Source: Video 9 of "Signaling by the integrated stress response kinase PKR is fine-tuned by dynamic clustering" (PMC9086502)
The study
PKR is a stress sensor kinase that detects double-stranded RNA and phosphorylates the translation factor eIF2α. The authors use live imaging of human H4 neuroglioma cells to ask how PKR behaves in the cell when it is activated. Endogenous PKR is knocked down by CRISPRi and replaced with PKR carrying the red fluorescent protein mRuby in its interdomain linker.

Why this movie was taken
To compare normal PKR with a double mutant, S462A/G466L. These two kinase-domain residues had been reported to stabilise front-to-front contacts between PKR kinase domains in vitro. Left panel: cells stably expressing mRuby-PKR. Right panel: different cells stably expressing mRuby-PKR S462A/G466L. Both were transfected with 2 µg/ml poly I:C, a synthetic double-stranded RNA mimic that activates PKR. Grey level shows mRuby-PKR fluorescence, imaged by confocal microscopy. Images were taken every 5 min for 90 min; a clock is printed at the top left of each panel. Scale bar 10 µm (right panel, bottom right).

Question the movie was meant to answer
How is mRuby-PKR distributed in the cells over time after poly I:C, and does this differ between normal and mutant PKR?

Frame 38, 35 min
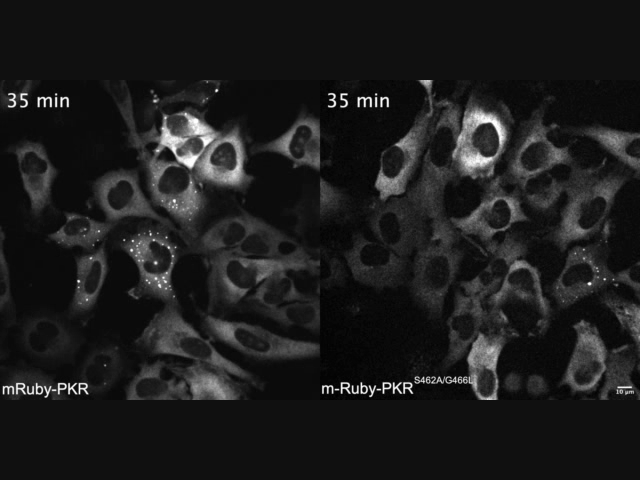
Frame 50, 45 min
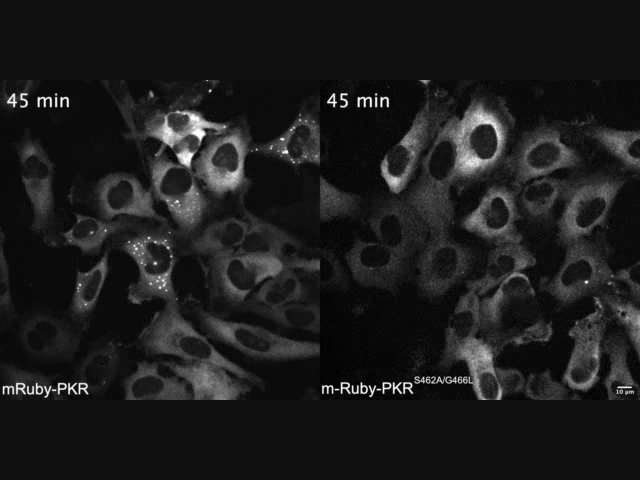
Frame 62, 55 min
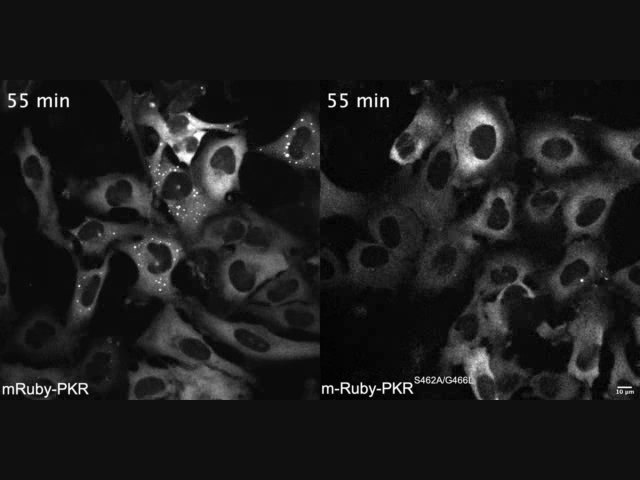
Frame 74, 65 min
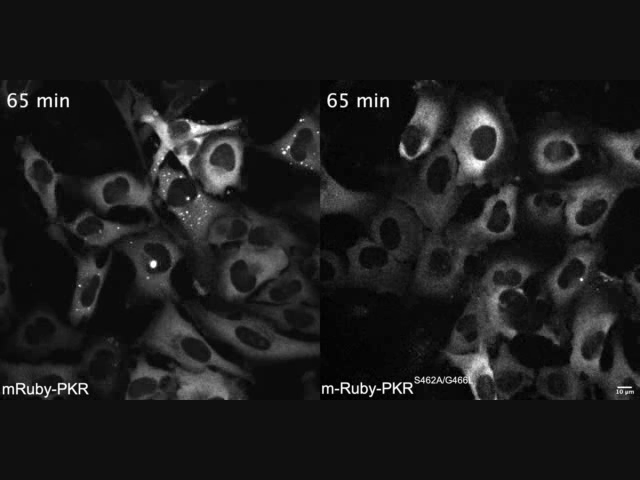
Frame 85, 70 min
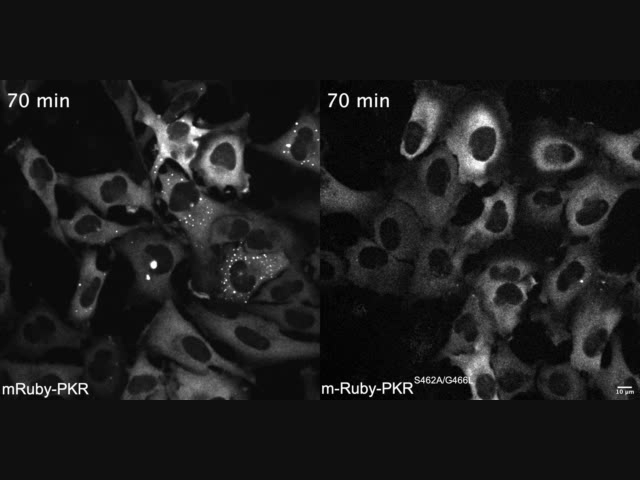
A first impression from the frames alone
The front-to-front mutant still forms abrupt PKR clusters in a few cells. Seen: a diffuse mutant cell fills with puncta by 30 min, a second by 80 min, and a third shows a spot and faint puncta at 85-90 min. The first two switch within one 5 min interval, as normal cells do, but responders are fewer and mostly later. Inference: the mutations appear to lower the chance or extent of assembly without abolishing it. RNA multivalency plus residual kinase contacts may be enough above a threshold RNA dose, or a little residual endogenous PKR could help seed the clusters.

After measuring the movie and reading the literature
Cluster-blocking PKR mutant still clusters in few cells
In one field of cells carrying a mutant of the RNA sensor PKR meant to stop it clumping, three cells still showed clumps, two of them appearing abruptly, a leftover response that the paper already plots and that leftover normal PKR might explain.

PKR, a sensor of double-stranded RNA, gathers into bright clusters when poly I:C enters the cell. The paper mutated two residues thought to hold PKR molecules front to front and reports that clustering falls sharply. The finding examined here is that it does not vanish. The cause cannot be tested in this film: RNA is unlabelled, the cells are a knockdown, and no other opened movie contains the mutant.

The observation holds in 3 mutant cells of one field. The first goes from diffuse to punctate by 30 min; its box count rises from 3 to 11 and 17. The second jumps from 2 to 10 between 75 and 80 min. Both survive a fourfold threshold sweep. The third has one firm spot at 85-90 min; its fainter puncta are not separable from its own earlier noise. Abrupt onset is therefore seen in 2 of 3 mutant cells and in 4 of 7 normal cells. Five non-responding mutant boxes stay at 0-3, although the brightest cell may carry two late spots. Mutant responders are fewer, but 'later' is not shown, since onsets of 30-85 min fall within the normal 10-85 min.

The paper already plots this. Mutant cells with clusters climb to about 20% of maximum and 0.75 clusters per cell, against 2.3 for normal, and the text says 'dramatically reduced'. In review the authors allowed that transient contacts may survive the mutations.

I favour weakened but remaining assembly by the mutant protein itself, at about 55%. RNA binding and other contacts would suffice in some cells. In another study, PKR unable to bind RNA still entered RNA foci, more slowly and in fewer cells, in a knockout background. Partial recruitment of a PKR mutant thus has precedent.

The strongest rival is residual endogenous PKR, at about 35%. The uncropped blot behind Fig. S5B shows a strong lower phospho-PKR band after poly I:C in both lines, outside the published crop and not seen in the FLAG pull-down. A similar band runs level with endogenous PKR in Fig. S1E. Because FLAG follows the kinase domain, a kinase fragment should have been pulled down, so endogenous PKR is the likelier identity, though this is inferred. Its absence from the pull-down also gives no sign that it binds the mutant stably. Lysosomes or debris fit poorly with the two sudden bursts.

A weak lead remains: in both mutant cells with many puncta, small clusters thinned quickly. One normal cell did likewise, so two cells establish little. Following many mutant cells in a full knockout with labelled RNA would decide between the explanations.

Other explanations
1. Residual endogenous PKR seeds clusters and draws in mutant protein: about 35%. For: the uncropped Fig. S5B p-PKR blot shows a strong lower band in poly I:C input lanes of BOTH normal and mutant lines, outside the published crop, absent or faint without poly I:C and not seen in the FLAG pull-downs. In Fig. S1E a lower p-PKR band in the mRuby-PKR line runs level with endogenous PKR of parental cells. The construct carries FLAG at its C-terminus after the kinase domain (Fig. S1A), so a kinase fragment would be expected in the pull-down; its absence favours endogenous PKR. Caveats: identity is inferred, lanes of the uncropped blot carry no labels or size marks, and a fragment that lost FLAG would look the same. Against: the band's absence from FLAG pull-down gives no sign of stable association with tagged mutant in lysate; Fig. S1C shows little endogenous-size PKR; both lines have the band, yet clustering differs greatly. No blot shows it inside clusters.
2. Lysosomes, autofluorescence or carrier debris as the whole explanation: about 5% for A and B, about 15% for C. For: a few spots persist at the A junction; no second colour. Against: cell-wide sudden onset, growth and loss.
3. Compression or repeated frames: rejected for A and B, which persist over distinct time points and thresholds.
4. Lower mutant level or a lower RNA dose in that field explains the rarity: about 25% as a contributor (not exclusive). Fig. S5D shows lower mutant fluorescence.

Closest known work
PMC9086502 (source, opened): same mutant and cells; already plots rare, reduced, rising clustering. Left over: two single-cell onset traces, and no mechanism.
PMC9388085 (opened): nearest independent work. Same: a PKR interaction mutant (A158D) enters RNA foci less, later and in fewer cells. Differs: dsRNA-binding mutation, U-2 OS/A549 system, PKR-knockout backgrounds for the live quantification; front-to-front mutant not tested in the passages read.
PMC11234502 (review): search hit only, not opened. Mayo and colleagues 2019: known only through the source. Searches in checks returned no other paper on this mutant in cells.

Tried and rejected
Whole-panel spot counts marked labels, edges and noise, with up to 181 mutant-panel hits before onset; not used. Replaced by per-cell boxes checked on visible normal responders and non-responders and swept over four thresholds: A and B survive, C survives only as one spot. 'Later' was dropped because ranges overlap. 'Third cell with puncta' was narrowed to one firm spot. A responder-fraction test was not made: one field each and border cells. A blebbing lower-right mutant cell at 90 min was excluded. My first report put residual PKR at 20% and counted four non-responder boxes; the uncropped blots raised the former and the correct number is five.

